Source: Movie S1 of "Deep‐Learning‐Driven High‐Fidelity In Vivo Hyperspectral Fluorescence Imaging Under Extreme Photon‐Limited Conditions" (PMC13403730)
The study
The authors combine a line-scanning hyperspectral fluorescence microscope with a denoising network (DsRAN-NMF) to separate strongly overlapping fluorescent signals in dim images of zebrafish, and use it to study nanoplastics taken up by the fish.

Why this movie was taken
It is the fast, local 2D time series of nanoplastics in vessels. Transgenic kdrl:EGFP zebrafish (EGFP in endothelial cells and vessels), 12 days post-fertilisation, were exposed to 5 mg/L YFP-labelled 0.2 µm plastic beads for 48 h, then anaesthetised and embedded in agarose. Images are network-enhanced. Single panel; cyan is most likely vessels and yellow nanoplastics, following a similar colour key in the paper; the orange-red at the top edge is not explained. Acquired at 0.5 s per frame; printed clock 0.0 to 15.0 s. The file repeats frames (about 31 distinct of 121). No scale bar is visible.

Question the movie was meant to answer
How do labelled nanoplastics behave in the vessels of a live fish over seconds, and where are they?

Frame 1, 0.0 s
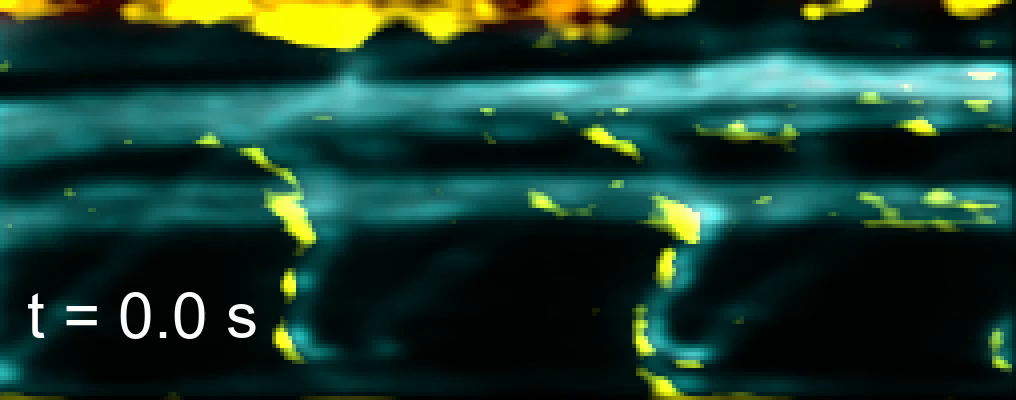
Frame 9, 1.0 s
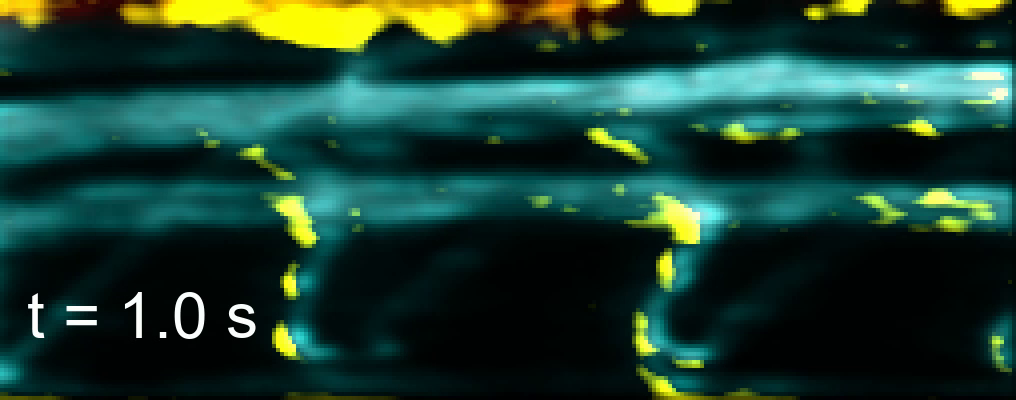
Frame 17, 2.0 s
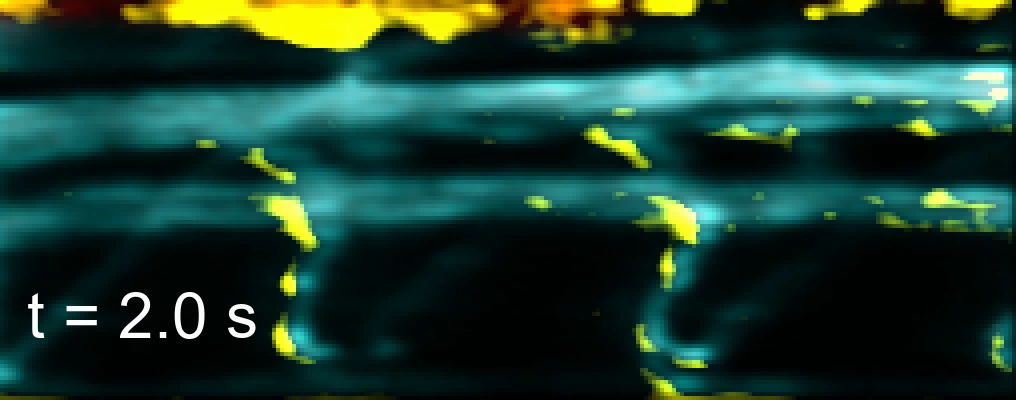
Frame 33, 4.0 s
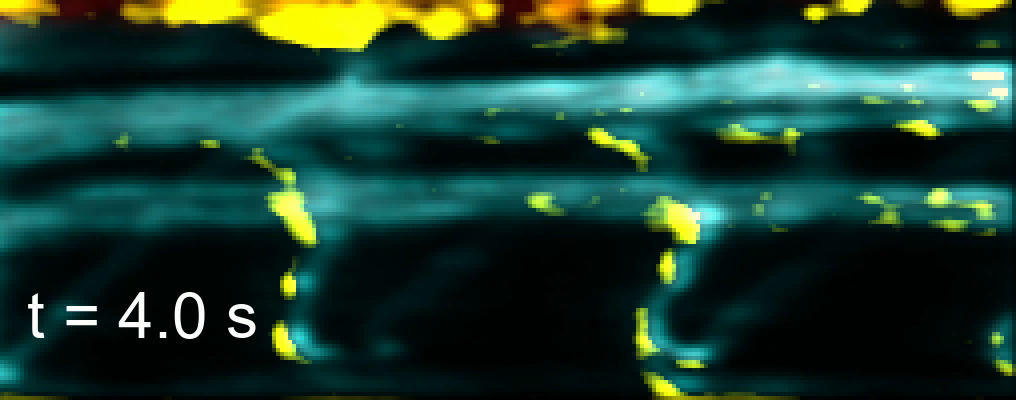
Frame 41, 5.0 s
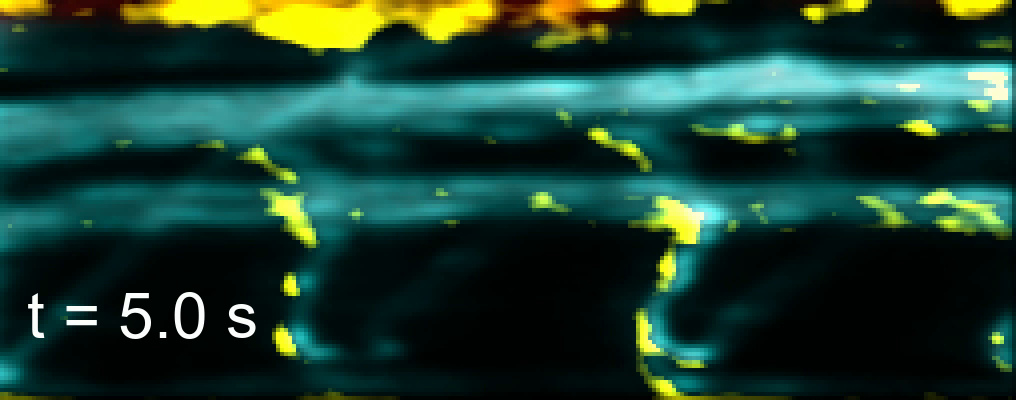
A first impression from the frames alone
Nanoplastic signal lies on the same side of the endothelium at every segmental level, which could be a position-to-wavelength error along the scan axis. Seen: along both branches the nanoplastic signal stays on the same body-axis side of the EGFP at a similar distance, and the deposit at the field's edge is a rim on that same side. The second junction patch also ends in an abrupt straight border against the brightest EGFP spot of the axial vessel. Inference: the dim bands cross all vessels, so the scanned line probably lies across the trunk and the scan runs along the body axis. In slit-based spectral imaging, an object off-centre along the dispersion axis can appear shifted in wavelength. One flank of a vessel crossing the scan could then be assigned to YFP and the other to EGFP, while vessels parallel to the scan would be spared along their length. This goes beyond simple channel misregistration and would affect the localisation claim. Real one-sided deposits in perivascular cells, lymphatics or pigment cells remain possible.

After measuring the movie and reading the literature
Plastic signal hugs one edge of vessels
In this single movie of one fish, the colour read as plastic beads lies almost only on the left and lower edges of green-labelled vessels, which looks more like an edge error in colour separation than beads inside vessels, but the cause is untested and real structures beside the vessels remain possible.

The movie is meant to show where fluorescent plastic beads sit in vessels of a live zebrafish. The first reader saw bead colour on one side of the vessels and suspected the optics. The tests that would decide, raw spectra, unexposed siblings and rotating the fish, cannot be run from this file. The one test of the reader's exact mechanism that could be run went against its simple form.

The pattern is real in this one fish. Yellow lies left of the EGFP ridge in 68 of 69 yellow rows on two branches. Over the field, 17% of 2,077 left-flank pixels are yellow against 0.0% of 2,509 right-flank pixels. Steeper left edges are more often yellow, up to 86%. The offset is also downward.

Two results favour an edge error. The relative EGFP gradient towards the right and slightly up predicts yellow in both branches and in axial vessels (AUC 0.95-0.97), against at most 0.73 for shifted masks; its angle was tuned on the same data. It is not a complete rule: only 36-82% of pixels above the tested gradient cut-offs of 0.1-0.3 are yellow. And dim bands cross all vessels as one oscillation continuing between frames, so the scan runs roughly along the body axis. Beads emitting at 515 nm are close to EGFP (established knowledge), so small shifts could matter.

Against a pure slit error, the band tilt puts the scan direction near +18 degrees, while the best gradient direction is -12 (95% -15 to -6). At +18 the prediction falls to 0.684 overall and to chance, 0.564, in axial vessels. The reported 0.91 nm width gives under 1% false signal in a simulation with assumed spectra. Some steep left edges carry no yellow, and a plain shifted copy fits branch 1 slightly better. An added shift along the slit, of the kind known in push-broom imagers, could help, but that is untested.

The main rival is anatomical. Trunk lymphatic cells associate with segmental arteries, and beaded strands repeat at both branches. That fits the branches well but does not readily explain the axial patches.

In the passages read, the paper describes accumulation in secondary vessels and does not discuss edge bias; searches found no unexposed control. No figure could be opened. I put an edge error of some kind at 55%. What is shown is the one-sided pattern, and that this movie alone does not place beads inside these vessels.

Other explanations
- Real one-sided structure beside each artery holding beads or autofluorescent (lymphatic, mural, nerve, pigment): about 30%. For: beaded pieces and thin diagonal strands repeat at 2 of 2 full branches; trunk lymphatic cells associate with arterial segmental vessels; mismatch (a) above. Against: axial patches follow the same gradient rule and right flanks are empty.
- Beads in the lumen or on the endothelium, as the authors read it: about 10%. For: the main deposits persist for 15 s and small specks vary. Against: on the branches yellow is centred out on the flank (about 0.2-0.4 of peak EGFP), not on the ridge.
- Fixed colour-channel shift: low alone. AUC 0.94-0.99 on branches but 0.66-0.73 in axial vessels.
- Motion between colours: very low; the line-wise spectrograph records both colours in one exposure.
- Network or display threshold: may make the sharp borders; no evident reason for one side. Untested, no raw data.

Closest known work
Nearest opened: PMC9784669 (passages). Push-broom imagers suffer keystone, smile and detector rotation, with ghosting at transitions, detected by unmixing. Same class of error; differs in being airborne, along the spatial direction, with no fluorescence. Left as new: only the measured one-sided pattern in this movie, not a new kind of error.
- PMC4569691 (opened, passages): hyperspectral descanned light sheet, same architecture, daily wavelength calibration; no one-sided edge error in the passages read.
- PMC9042226 (opened, passages): lymphatic cells associate with arterial segmental vessels; supports the anatomical rival; no plastics.
- PMC13608096 (opened, passages): review asking for dye-only and unlabelled controls; a different error.
- PMC8838899 (opened, passages): coded-slit imager; nothing relevant in the passages returned.
- Listing only: PMC6886781 (bleed-through after unmixing), PMC10611318 (slit homogenizer), PMC9505408 (50 nm but not 100 nm beads circulating in larvae).

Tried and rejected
- Scan along the dorsoventral axis, suggested by 100 rows x 4 ms = 0.4 s: rejected by bands running across the trunk and coherent along x.
- Simple slit-position error along the inferred scan normal: disfavoured (AUC 0.684 overall, 0.564 axial).
- One fixed offset for all yellow: rejected by axial vessels, though it fits branch 1 best.
- Line-to-line noise correlation for the scan axis: inconclusive after smoothing.
- EGFP ridge narrowed on the yellow side: not seen, half-widths about equal, so no sign that the flank's EGFP was taken away.
- Whether yellow dims with the dark bands: inconclusive, r 0.07, yellow mostly saturated.
- Origin of the dim bands (heartbeat or laser) and absolute spectral shift: not resolved.

